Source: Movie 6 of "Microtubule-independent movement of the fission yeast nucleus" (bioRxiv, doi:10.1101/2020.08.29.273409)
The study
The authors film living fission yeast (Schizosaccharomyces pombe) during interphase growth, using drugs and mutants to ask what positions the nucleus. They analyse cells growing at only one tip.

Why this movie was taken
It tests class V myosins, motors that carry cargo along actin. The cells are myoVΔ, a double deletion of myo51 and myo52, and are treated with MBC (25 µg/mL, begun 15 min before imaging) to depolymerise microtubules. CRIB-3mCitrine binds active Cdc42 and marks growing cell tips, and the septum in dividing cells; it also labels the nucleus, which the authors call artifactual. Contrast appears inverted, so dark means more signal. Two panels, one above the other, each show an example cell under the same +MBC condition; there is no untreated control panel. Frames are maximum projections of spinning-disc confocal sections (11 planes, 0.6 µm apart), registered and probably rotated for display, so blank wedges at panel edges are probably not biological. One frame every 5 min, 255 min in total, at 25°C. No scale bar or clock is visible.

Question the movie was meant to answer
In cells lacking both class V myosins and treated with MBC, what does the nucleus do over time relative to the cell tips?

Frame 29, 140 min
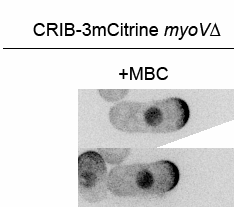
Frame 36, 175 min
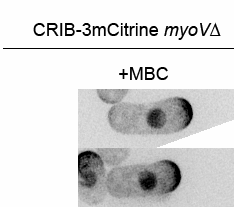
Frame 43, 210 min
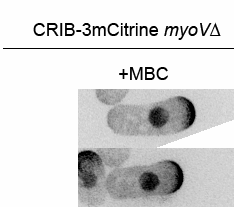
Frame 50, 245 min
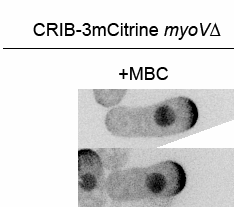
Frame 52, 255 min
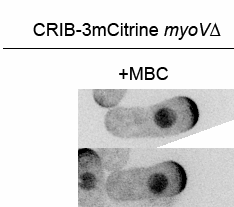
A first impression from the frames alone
Both nuclei speed up toward the tip in the same late window, outpacing growth. Seen: after a nearly constant or slowly changing gap, both nuclei close on the CRIB-capped tip from about 220 min. The lower nucleus moves clearly faster than its tip from 225 to 255 min and returns to about its starting gap. The upper nucleus makes its largest advance between 230 and 245 min, then only keeps pace. Carriage by uniformly elongating cytoplasm should not shrink the gap. Inference: the similar timing in two cells of different length suggests a shared trigger, such as time in MBC, cell-cycle stage, partial microtubule regrowth behind the nucleus, or a tip-directed pull that strengthens. Two cells could also coincide by chance, and the steps are only a few pixels.

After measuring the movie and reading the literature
Two drugged yeast nuclei finally outrun their tips
In 2 of the 3 visible yeast cells lacking microtubules and two cargo motors, the nucleus drifts at or below the speed of the growing cell end for over three hours, then in the last half hour moves two to three times faster and gains on that end, although the paper says the nucleus does not outpace tip growth; the cause is untested.

The tests that would name a cause (alignment to mitosis, tubulin and actin markers, actin removal during the run) cannot be made with these movies. What follows separates what is seen from what is guessed.

In fission yeast without microtubules the nucleus still creeps toward the growing end. The source paper shows that this needs actin cables and ER-membrane contacts but not class V myosins, and states that it does not exceed tip growth.

Seen: both main myoVΔ nuclei hurry at the end. For about 215 min each moves at 8-9 nm/min and its gap to the tip holds or widens. Fits place a break at 217 and 223 min. The nuclei then move at 20 and 29 nm/min while the tips grow at 8-9. The gap falls 0.37 and 0.58 µm in 30 min, beyond any earlier window. Both edges of each nucleus move, and the distance is internal to the cell, so swelling, drift and registration do not explain it. The authors' kymographs bend at the same place, unremarked; their velocity uses first and last frames only. A third myoVΔ cell, cropped and hard to track, shows no run. The count is 2 of 3.

Is there a shared trigger? Time in drug is unlikely, given the third cell. In other movies 4 of 4 uncentrifuged wild-type or for3-3GFP MBC nuclei sped up two- to threefold before sequences ending at different times, and 0 of 2 formin-dead I930A nuclei did. That fits a late-cycle change. But only 1 of the 4 clearly outran its tip. Both for3Δ MBC nuclei and both for3-3GFP DMSO nuclei also rose, myo52Δ MBC split 2 of 4, and the alignment was made afterwards. Neither dependence on formin nor specificity to MBC is established.

Rivals remain. Actin displaces nuclei when the spindle fails in mitosis (PMC7814194), though here the CRIB cap and tip growth persist to the last frame. Chance steps are possible: two myo52Δ cells show gap changes of -0.36 µm, as large as the upper cell's. Nearness to the tip could sustain a run but not start it. Microtubule regrowth is unlikely from the low jitter, measured over whole traces only.

New is narrow: runs exceeding tip speed in two cells, at odds with a general sentence kept in the published version (PMC8015250), if that sentence covers momentary and not only net speed. A regulated late phase is a guess at about 0.3. Searches found no such report. The authors' own 35 traces, aligned to mitosis, could settle it.

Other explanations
1. Mitotic entry, with actin pushing an arrested nucleus off-centre (PMC7814194), about 20%. For: MBC blocks the spindle; the upper cell is 11.5 µm long. Against: the CRIB cap persists and the tip grows at about 8-9 nm/min to the end, unlike mitosis (established knowledge). Undecided: no later frames.
2. Random steps from disorganised actin, coinciding by chance, about 20%. For: n=2; the third cell does not run; both myo52Δ 'normal' MBC cells show 30-min gap changes of -0.36 µm, the size of the upper cell's -0.37, and aberrant ones reach -0.66. Against: both runs go the same way, six minutes apart, beyond every earlier window.
3. Proximity feedback (Fig. 3D), about 10%. Against as a starter: runs begin when the gap is near its largest (upper) or unchanged for about 2 h (lower). It could sustain them.
4. Partial microtubule regrowth or a field-wide drug-time trigger, about 5%. Against: whole-trace nuclear jitter 0.08-0.09 µm per frame against 0.14-0.31 in DMSO cells (other strains, not specific to the late window); third cell does not run. No tubulin marker.
5. Shape or pressure change, about 3%. For: the upper cell's rear edge retreats faster late (about 6 against 3 nm/min), but in the opposite direction to the nucleus. Lower rear edge not measurable.
6. Tracking or registration artefact, about 2%.

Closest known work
Nearest: PMC8015250 (J Cell Sci 2021, published version; opened by word search). Same strain, movie and 'does not exceed the rate of tip growth' sentence; no passage found on a late speed-up. Left as new: the time-resolved run that exceeds tip speed in 2 of 3 visible myoVΔ cells.
PMC7814194 (Yukawa 2021; opened, only abstract and introduction passages returned): actin-dependent displacement of the nucleus in mitotically arrested fission yeast. Same: actin moving a nucleus off-centre. Differs: mitotic mutants, not CRIB-capped growing cells; no tip-relative speed in the passages read. If the runs here are mitotic, this is a new case of that known kind.
PMC2953530 (not opened; abstract): nuclear fission without spindle microtubules.
Searches 29-31, 35, 36 found no report of nuclei overtaking tip growth in MBC.

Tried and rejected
Time-in-drug trigger: disfavoured by the third cell and by the differing times in other movies. Swelling mimicking motion: both nuclear edges move. Tip deceleration: tip speed changes little. A check tip tracker caught panel edges and was replaced. Lower cell's rear edge not trackable. Tip tracks of for3Δ MBC1, I930A MBC2 and the far-displaced centrifuged cell show impossible retreats, so only their nuclear speeds are used. Padded repeat frames were cut. A median filter flattens final tip speeds in checks (myoVΔ tips read 5-6 nm/min in a check against 8-9), which exaggerates outrunning there. Scale in other movies is nominal. No tool calls remained to test further.

